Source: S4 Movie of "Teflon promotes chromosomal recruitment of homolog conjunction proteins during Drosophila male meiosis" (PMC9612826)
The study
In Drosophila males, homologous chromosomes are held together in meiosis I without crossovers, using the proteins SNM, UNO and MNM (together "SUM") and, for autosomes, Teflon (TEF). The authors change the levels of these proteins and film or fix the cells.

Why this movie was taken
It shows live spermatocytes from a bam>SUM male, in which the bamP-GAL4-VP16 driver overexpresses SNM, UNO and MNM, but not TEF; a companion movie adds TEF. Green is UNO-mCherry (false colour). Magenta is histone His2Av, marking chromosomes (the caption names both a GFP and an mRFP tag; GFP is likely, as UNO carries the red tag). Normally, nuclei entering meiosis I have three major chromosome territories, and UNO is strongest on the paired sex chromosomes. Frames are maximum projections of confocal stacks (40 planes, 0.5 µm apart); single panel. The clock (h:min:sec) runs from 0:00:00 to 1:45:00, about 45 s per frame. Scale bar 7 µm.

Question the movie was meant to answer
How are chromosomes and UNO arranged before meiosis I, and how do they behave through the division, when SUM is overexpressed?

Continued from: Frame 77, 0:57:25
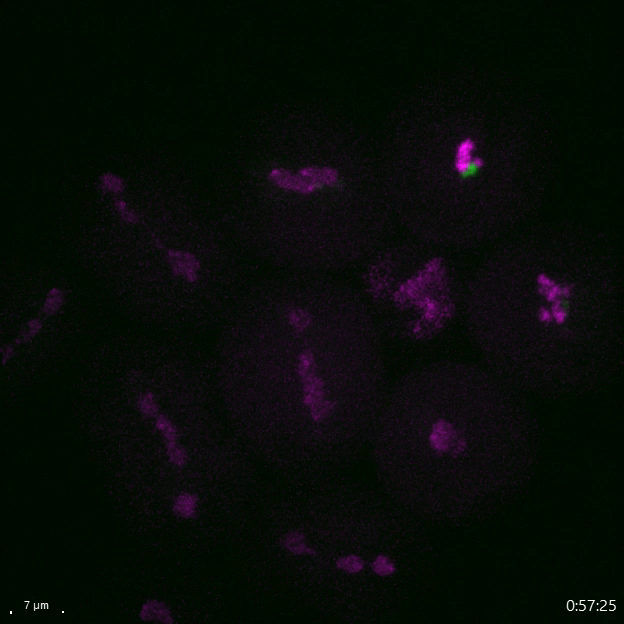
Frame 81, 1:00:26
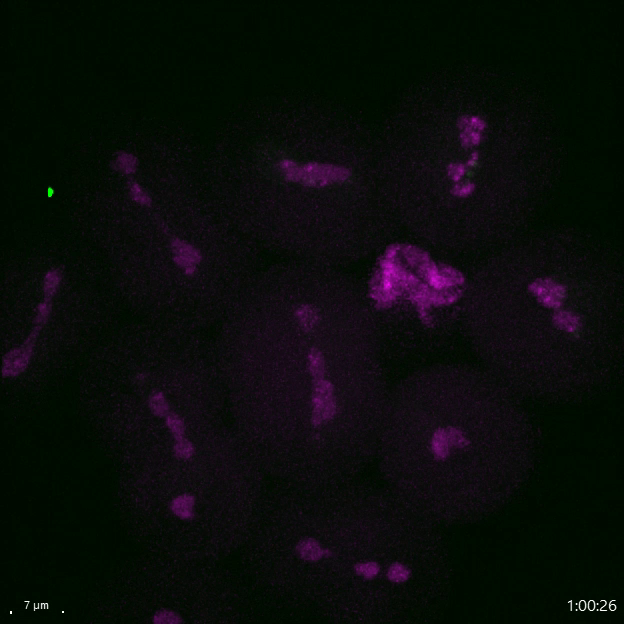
The top-right spermatocyte, the last to keep a clear UNO focus, now enters anaphase I, so every cell in view has reached it or very probably has. Its UNO shrinks by 0:58:10, while the chromatin cluster has barely lengthened. UNO then fades to a trace as the chromatin extends from about 5 to 11 µm and divides into unequal groups. His2Av stays easy to see, so depth alone is unlikely to explain this loss, which fits separase cleaving UNO as homologs come under tension. The last UNO lies beside a small chromatin piece between the groups, probably part of the sex bivalent. This comes about 33 minutes after the cell's envelope leaked, nearly the interval of the first cells, so each cell seems to run its own clock from entry to anaphase.

The rightmost cell's lobes gather into two touching masses by 0:59:41, with UNO almost gone. In the older cells, separation largely stalls: the upper-left thread and the intermediate masses in the lower-left, central and second cells persist, and a continuous chain about 17 µm from end to end runs through the left-edge cell. Something therefore still holds chromosomes together after visible UNO has gone, perhaps undetected UNO or entangled DNA.

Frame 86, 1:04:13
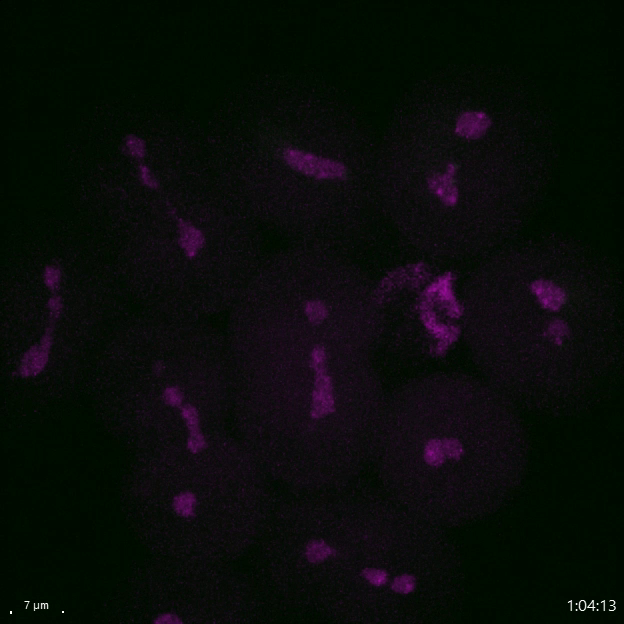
Chromosome separation resolves in the youngest cells but stays stalled in most of the older ones. In the top-right cell, the small chromatin piece that carried the last UNO joins the lower group, and its UNO falls below detection by about 1:03:27. The cell now holds two compact groups roughly 9 µm apart. Loss of UNO can therefore be followed by fairly clean separation, although this cannot show whether the X and Y went to opposite poles. The rightmost cell's touching masses also part, and the third cell's clump becomes two abutting masses, perhaps an anaphase seen nearly end-on.

Elsewhere the spans barely change: the upper-left thread persists but looks fainter or interrupted, the left-edge chain stays continuous, and the top-middle bar remains undivided. Something still resists spindle pulling there, perhaps residual conjunction or entangled DNA.

The presumed somatic nucleus folds into an open arc and dims, still without dividing.

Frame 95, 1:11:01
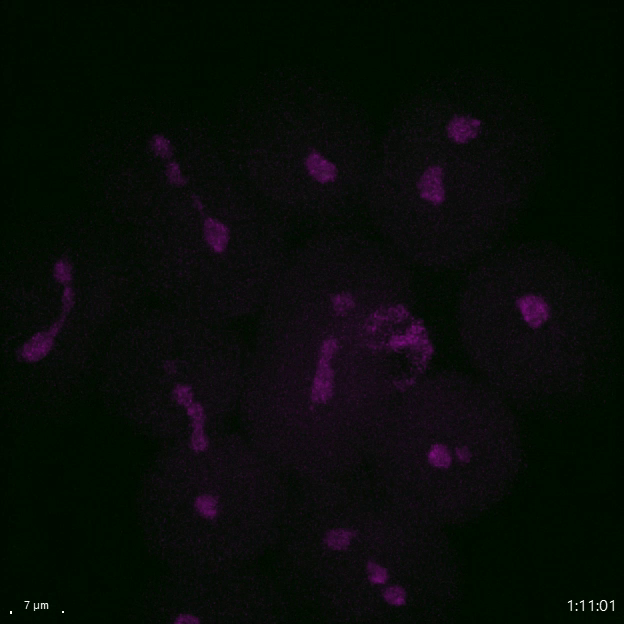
Spindle pulling now seems to produce little further separation in the older cells. Measured between the centres of the outermost masses, their spacing stays flat or shrinks slightly: about 14 µm in the upper-left cell and 11 µm in the left-edge cell. The upper-left thread is reduced to a short remnant with a gap, so it may have snapped or thinned below detection, while the left-edge chain stays continuous and the central and second cells keep their intermediate masses. No UNO focus returns, and the faint autosomal UNO is no longer above background, leaving the link's nature open: SNM and MNM are unlabelled, and DNA entanglement remains possible.

In the top-right cell, the two groups smooth and compact while staying 8–9 µm apart, consistent with late anaphase or telophase.

In the rightmost and third cells, one mass fades while its partner stays bright, probably because that group moves deeper or out of the imaged stack, supporting separation partly along depth. The top-middle bar shortens from about 9 to 5 µm. It may be tilting likewise, or unresolved chromatin may be recoiling as spindle force falls, so this cell cannot be scored as separated or failed.

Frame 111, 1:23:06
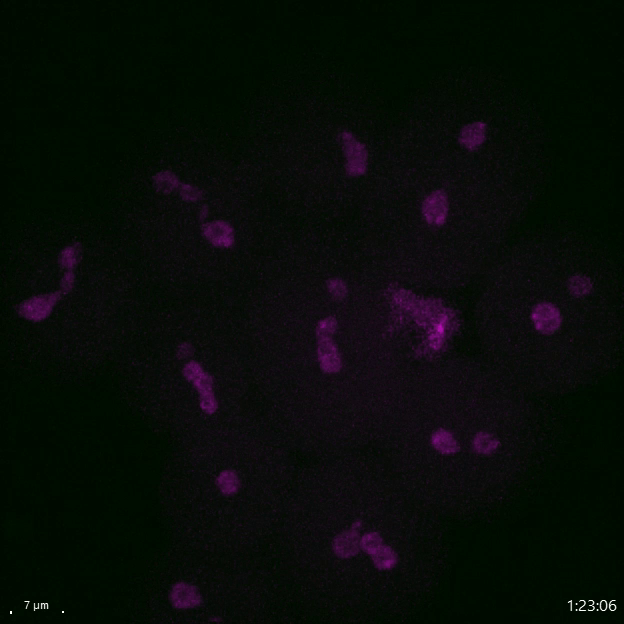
The spermatocytes now leave meiosis I, rebuilding nuclei whether or not their chromosomes have separated. Chromatin masses swell and round up, and several show dimmer centres by 1:23:06. This fits Cdk1 activity falling, chromatin loosening and envelopes reforming (telophase I), although no envelope is labelled. The top-right cell does this cleanly, its two groups moving from about 9 to 11 µm apart, as expected if nothing joins them while the spindle still elongates. Partner masses brighten in the third cell and reappear in the rightmost cell from 1:20:50, supporting their earlier disappearance as a depth effect and showing two groups in each.

In the older cells, tangled chromatin relaxes rather than resolves: the outer masses of the upper-left chain close from about 14 to 10 µm apart, and the second cell's masses close into a touching cluster. The left-edge and lower-left chains stay beaded, so probably each lobe is being wrapped while still joined to its neighbours. Recoil of stretched links would explain this. The upper-left thread is traceable again at 1:13:16, so a clean snap looks unlikely. UNO stays undetectable, leaving the link unidentified.

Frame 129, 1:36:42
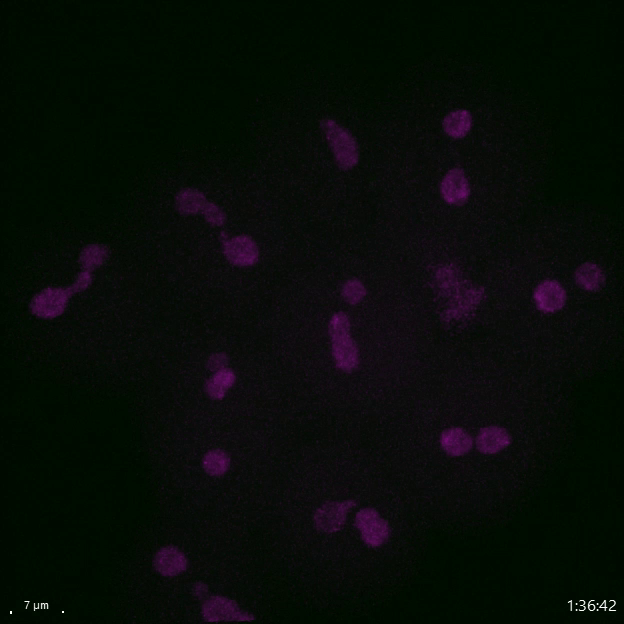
The spermatocytes settle into interphase-like nuclei after meiosis I, locking in both clean and failed separations. In the top-right, rightmost and third cells, paired groups become smooth, rounded and mostly a little larger, as decondensing chromatin would inside new envelopes (unlabelled). Partners lie slightly closer, 8–9 µm apart in the top-right cell, probably because the spindle has relaxed.

The older cells keep their connections. The left-edge nuclei are still joined through a small middle bead, and the upper-left cell retains a tapering stub reaching toward its other lobes. The lower-left chain shortens from about 9 to 5 µm, mostly by 1:32:10, while two of the second cell's lobes become one bilobed body. Neighbouring chromatin may be enclosed in one envelope, although tilt or overlap could contribute.

The top-middle body stays single, with no partner emerging, so tilt now looks a weaker explanation than failed separation. UNO stays undetectable, and no cell visibly begins meiosis II. The presumed somatic nucleus briefly opens, then collapses and dims without dividing.

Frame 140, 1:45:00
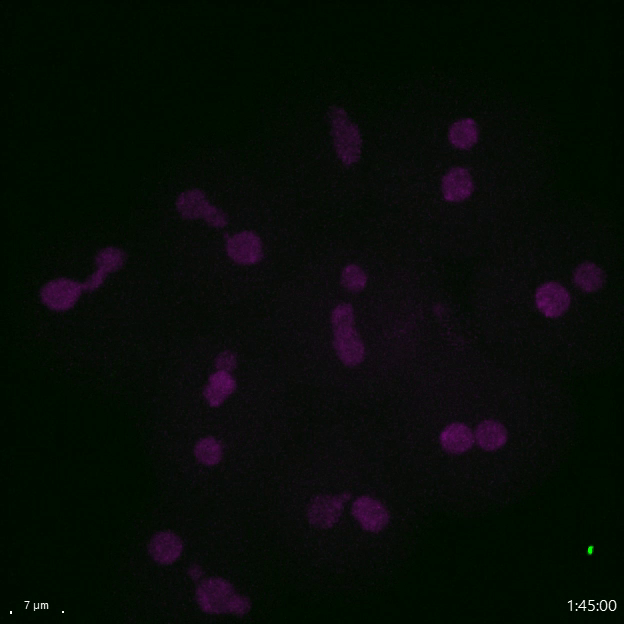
The spermatocytes remain in the interval after meiosis I, with no visible condensation for meiosis II, and their separation outcomes are now stable. In the cleaner cells, sister nuclei become rounder and draw together. The top-right pair closes from about 8.5 to 7 µm, and the third cell's pair comes into contact. The spindle has probably been dismantled, letting nuclei drift in shared cytoplasm, and chromatin stays apart in the top-right pair.

The other cells keep their links. The left-edge bead merges into a tapered neck joining two nuclei, the upper-left stub recedes without the lobes merging, and the central and top-middle bodies stay undivided. The first cell, drifting back into view, shows a small body between its larger nuclei, probably a lagging chromosome that formed its own micronucleus.

UNO remains undetectable on chromatin; the lone late spot lies away from every nucleus. Thus failed separation outlasts visible UNO, but without a control or labelled SNM and MNM, excess conjunction is only the likely cause. The presumed somatic nucleus spreads, collapses and almost vanishes, by death or leaving the stack.

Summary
Drosophila male homologs are held together by SNM, UNO and MNM instead of crossovers; separase cleaves UNO to free them (PMC7529252). At 0:00 all ten spermatocytes are in prophase I, with separate chromatin territories and, in each, one compact UNO focus on the presumed sex bivalent. Nuclear His2Av starts to escape from the first cell by 0:03:47 and has left the tenth by 0:27, in a wave-like order. Territories condense into separate bivalents, which carry at most faint autosomal UNO and make abrupt moves before congressing, probably driven by the unlabelled spindle. Anaphase I very probably begins in the first cell near 0:40 and reaches the last by 1:00, with UNO lost 31–33 minutes after envelope leakage in each cell that can be timed. UNO falls below detection as chromatin opens, but separation is often irregular, with bridges and intermediate masses. From about 1:11 to 1:23 chromatin rounds up into nuclei even where it is still joined. By 1:45 three cells hold cleanly paired nuclei; most others keep linked, extra or undivided bodies. No cell visibly starts meiosis II.

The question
The movie answers much of this. Before meiosis I the arrangement looks normal: most nuclei resolve two presumed autosomal territories plus a small UNO-bearing one (0:00:00), and condensation yields separate bivalents (0:15:06, 0:34:00). UNO stays concentrated on the sex bivalent, with a faint autosomal signal that is clearest once chromatin compacts (0:34:00) and gone after anaphase. The bivalents congress, but anaphase I is often defective, with bridges and lagging masses (1:00:26) that leave linked nuclei (1:45:00). In the companion movie of TEF overexpression alone, the cells that can be followed divide into rounded nuclei without lasting bridges, so the defect here is not simply an imaging effect. In the SUM-plus-TEF companion, shown at the same settings, UNO foci are about twice as bright or more and linked or stretched chromatin is more widespread, which fits excess conjunction as the cause. SNM and MNM are unlabelled here, chromosomes are not identified, and projection hides depth.

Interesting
Chromatin links outlast visible UNO, both focal and autosomal, as in the upper-left and left-edge cells. Residual conjunction below detection or DNA entanglement could hold them. Non-cleavable UNO also causes massive bridging, but there UNO stays on chromosomes (PMC7529252), whereas here it leaves. I am confident of the persistence, not the cause. Labelling SNM and MNM, and chromosome-specific FISH, would help separate these.

Timing stays regular although separation fails. The interval from envelope leakage to UNO loss is 31–33 minutes here, against about 28–30 minutes from leakage to chromatin opening in the TEF-only companion, so excess SUM seems to resist separation more than it delays the trigger. Comparing the two movies is tentative; a separase sensor and the wild-type interval under the same imaging would test it.

UNO focus brightness does not sort cells within this movie: the dim-focus second cell and the three brightest (top-middle, left-edge, lower-left) all separate badly or stay undivided, while the three clean cells lie between. The harmful excess may be the fainter autosomal pool. With ten cells and uncertain depth this is a guess; measuring autosomal UNO per cell against bridge scores, with tagged chromosomes, would test it.

Cells rebuild nuclei around unseparated chromatin, so meiotic exit apparently does not wait for separation. I am fairly sure of the rounding, less sure that envelopes enclose it. Lamin and tubulin markers, and longer filming into meiosis II, would show what becomes of linked nuclei.

